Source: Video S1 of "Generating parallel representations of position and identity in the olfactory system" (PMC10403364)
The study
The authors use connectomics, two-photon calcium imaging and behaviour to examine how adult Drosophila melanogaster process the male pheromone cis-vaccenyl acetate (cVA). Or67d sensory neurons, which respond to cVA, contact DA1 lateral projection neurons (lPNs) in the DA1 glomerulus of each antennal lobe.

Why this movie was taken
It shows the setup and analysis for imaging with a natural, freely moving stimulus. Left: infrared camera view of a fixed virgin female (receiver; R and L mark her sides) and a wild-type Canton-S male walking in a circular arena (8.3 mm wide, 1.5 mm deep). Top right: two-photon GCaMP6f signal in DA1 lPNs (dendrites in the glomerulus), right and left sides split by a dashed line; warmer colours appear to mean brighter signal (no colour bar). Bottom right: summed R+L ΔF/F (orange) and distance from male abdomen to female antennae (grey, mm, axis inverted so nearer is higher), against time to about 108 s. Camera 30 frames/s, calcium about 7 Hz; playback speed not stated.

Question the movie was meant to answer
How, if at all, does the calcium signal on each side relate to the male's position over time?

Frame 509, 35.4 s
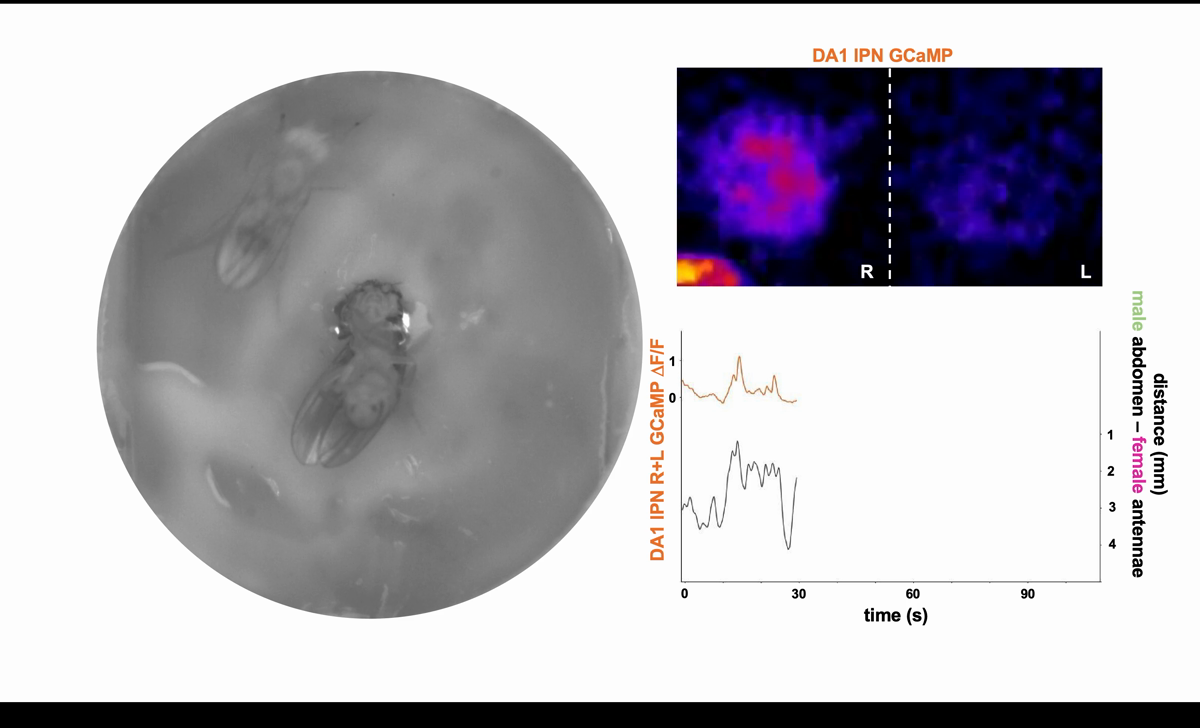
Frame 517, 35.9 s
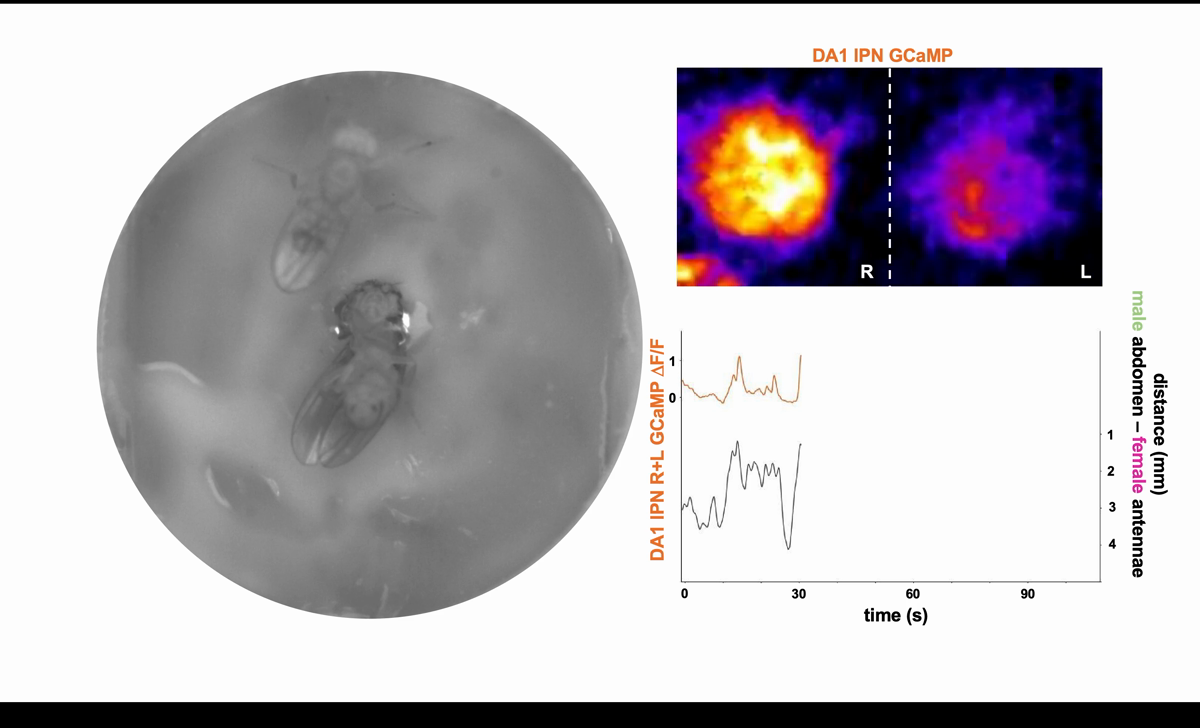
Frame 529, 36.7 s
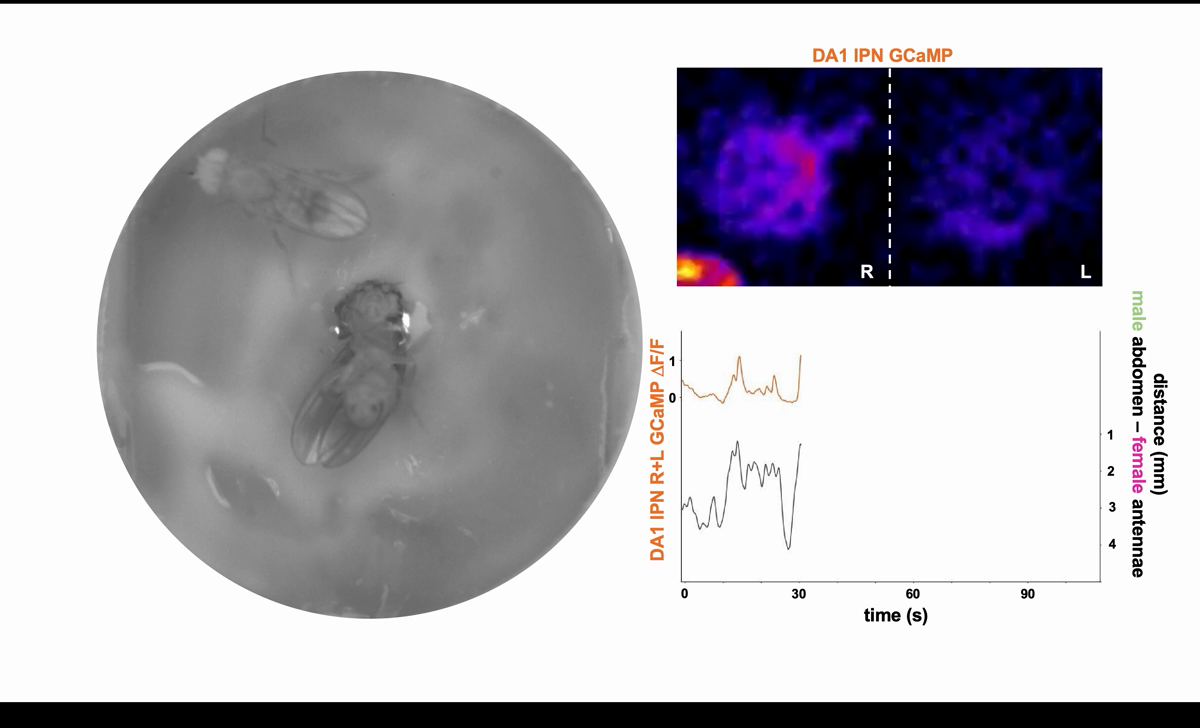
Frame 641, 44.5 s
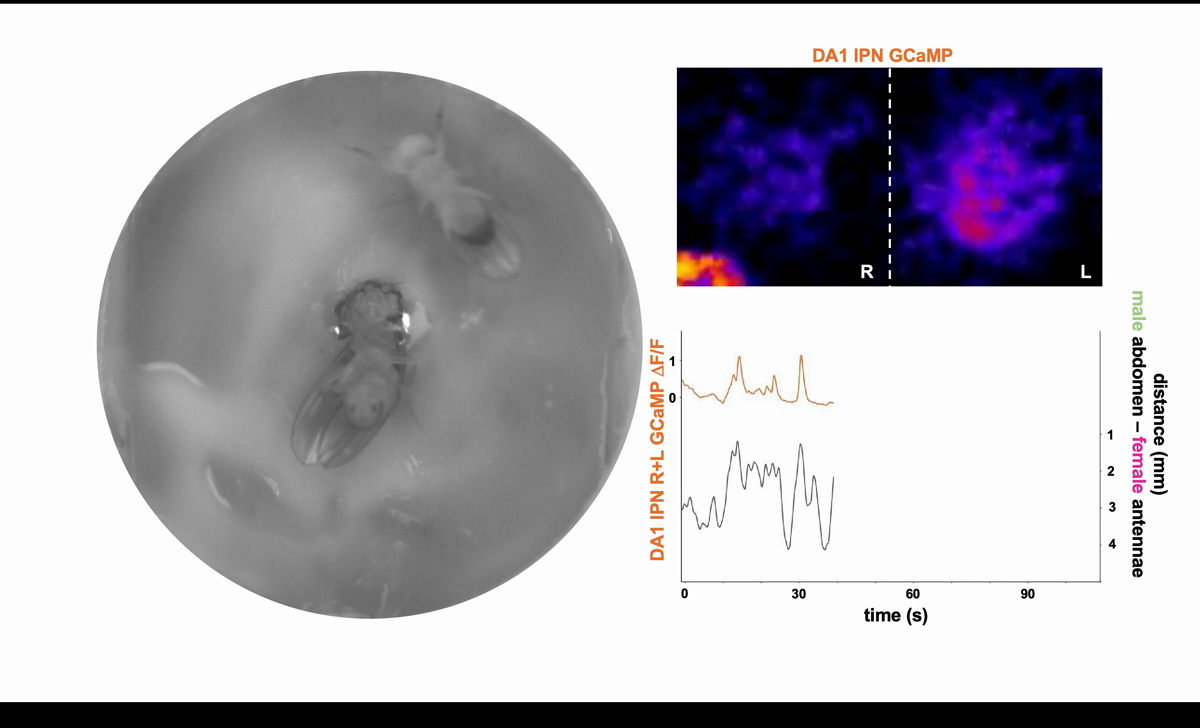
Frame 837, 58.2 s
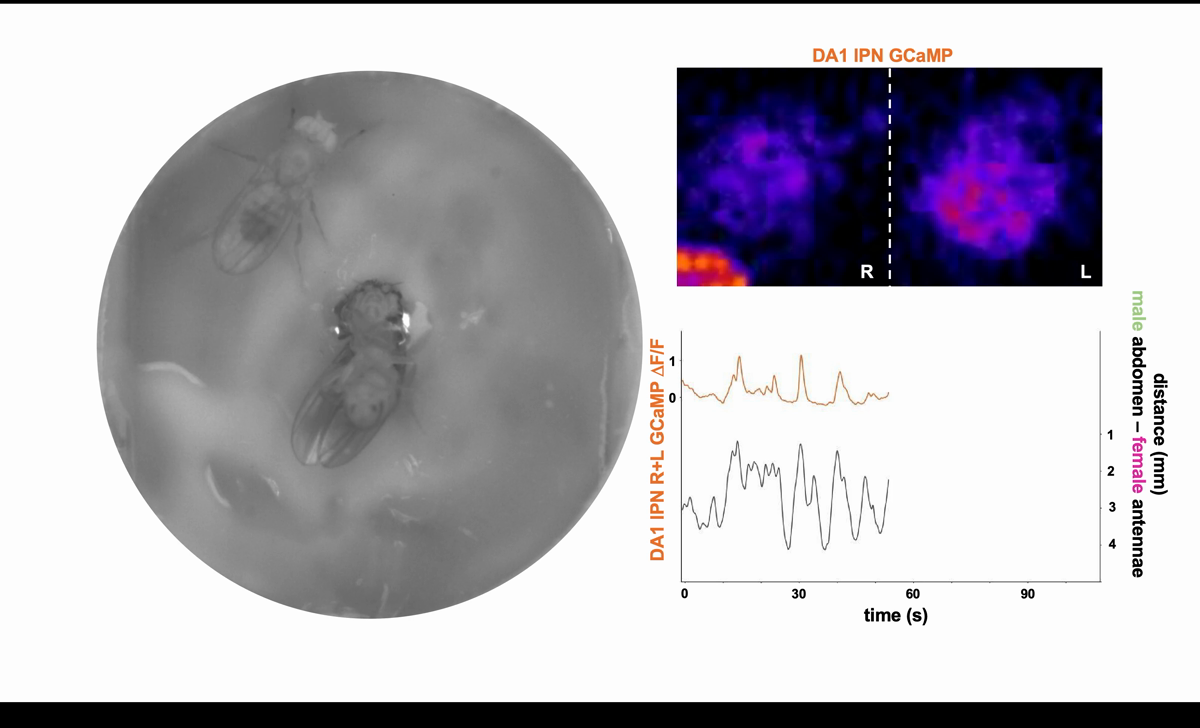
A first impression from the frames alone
One DA1 lobe often fires while the other stays dark, and activity changes lobe as the male's abdomen crosses her midline. Seen: at 35.4 s the right dendrites are active and the left stay near background with the abdomen front-right. At 86.8 s the left is intensely active and the right is dark with the male on the left. At 28.9 s and 89.4 s activity passes between lobes as he crosses ahead. Established, as cited in the notes: sensory axons generally reach both lobes with only a 30-50% same-side advantage, and either antenna was about equally effective in female DA1. Inference: a contrast this large needs either a very steep cVA gradient between antennae separated by a fraction of a millimetre, or circuit sharpening such as inhibition between lobes. Either would let DA1 encode the male's side as well as his presence.

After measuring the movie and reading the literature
Each DA1 lobe favours the male's side
In this one female fly, pheromone-relay neurons are usually brighter on the side where the male is and often hand over as he crosses in front of her, an effect the source paper already reports, plots and explains.

The cause cannot be tested in this movie: it has no sensory-neuron imaging, antennal block or silencing. What can be tested is whether each DA1 lobe follows the male's side, and in this one female it mostly does.

I recovered right and left signals from the colour panel and tracked the male. The recovered sum matches the paper's plotted trace (r=0.86) and the tracking its distance trace (r=0.89). In strong-contrast bouts the male's body was on the brighter side in 19 of 19 and his estimated abdomen in 17 of 19. A looser threshold gives 19 and 18 of 22, and uncorrected signals at that threshold 23 and 22 of 30. The reader's examples hold: right lobe at 27.1 and 89.4 s, left at 45.7 and 86.9 s, with a handover near 29 s as he crosses.

The reader's wording needs narrowing. Only 5 of 24 peaks are near one-sided. Of 12 crossings ahead of her, the balance moved toward the new side in 11 but fully reversed in 7. The left lobe joins half a second after the reader's 35.4 s example. The correlation with bearing is moderate, 0.44 by body and 0.39 by abdomen, though no circular shift equals it. Near 21.7 s the right lobe is brighter with the male on the left. The first 5.4 s are frozen and resting brightness drifts oppositely on the two sides, so early right dominance is not informative.

The reader inferred a steep gradient, inhibition between lobes, or both, giving a code for side. The paper shows both. It cites this video for the larger lPN than ORN contrast and maps R-L in six flies. Contralateral antennal block cuts lPN contrast from 42% to 11%; silencing the bilateral GABAergic neuron il3LN6 also lowers it. Separate right and left tuning, and decoding of the male's angle, are in Fig. 5. Nearly every experiment the reader proposed is there; simultaneous imaging of both layers is not.

The nearest other paper opened, PMC6629933, reports contralateral inhibition in third-order neurons, cVA included. The two other movies contain no calcium imaging.

Verdict: a sound reading of a movie made to show this, slightly overstated in how one-sided it is. It is in the source paper. Only single-clip handover timing is unplotted, and the sampling is too slow to make it informative.

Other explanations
1. Gradient alone, with ORNs equally one-sided. For: ORNs do show a side difference. Against: ORN contrast is smaller than lPN contrast, and lPN contrast falls with il3LN6 or contralateral antennal block (Fig. 4). Not testable in this movie. About 5%.
2. Motion, focus or display artefact. For: opposite slow drift, frozen start, low values lost at the black end of the colour table; drift explains the opening right bias and several wrong-side bouts that appear without baseline correction. Against: fast reversals in both directions follow bearing, between-lobe background is flat, no circular shift matches. About 2% for the fast events.
3. Both lobes at a fixed ratio (the stated refutation). Against: detrended R and L correlate only 0.32 and dominance reverses. Under 1%.
4. Vision or touch from the male. Not tested here. Against: virgin-female stimuli evoke almost no lPN response (Fig. 2H, S2D), though those were axon recordings with a mounted fly. About 1%.

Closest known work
PMC10403364 (source paper; opened): same movie, effect and mechanism. Left over: separate R and L traces for this single clip are not plotted. PMC6629933 (opened in passages): contralateral inhibition sharpens side differences, cVA included, but in third-order VLP neurons through the lateral horn, using antennal removal rather than a moving male. It cites Gaudry et al. 2013 for the 30-50% ipsilateral advantage; I did not open Gaudry.

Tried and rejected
Eight colour tables compared; Fire kept. Abdomen end chosen by matching the plotted distance, so the distance check is partly circular; body centroid used as a second measure (r with distance 0.87), and the two disagree on some bouts. Four baselines and two thresholds tried: r ranges 0.41-0.44 (body) and 0.36-0.39 (abdomen); all reported. Lag scan peaked at 0 to -0.2 s, not the published 280 ms lPN lag; my sampling (0.2 s) and tracking cannot test that. Fixed-ratio co-activation rejected. The abdomen crossing list was cut off by the output limit, so only body crossings are counted.

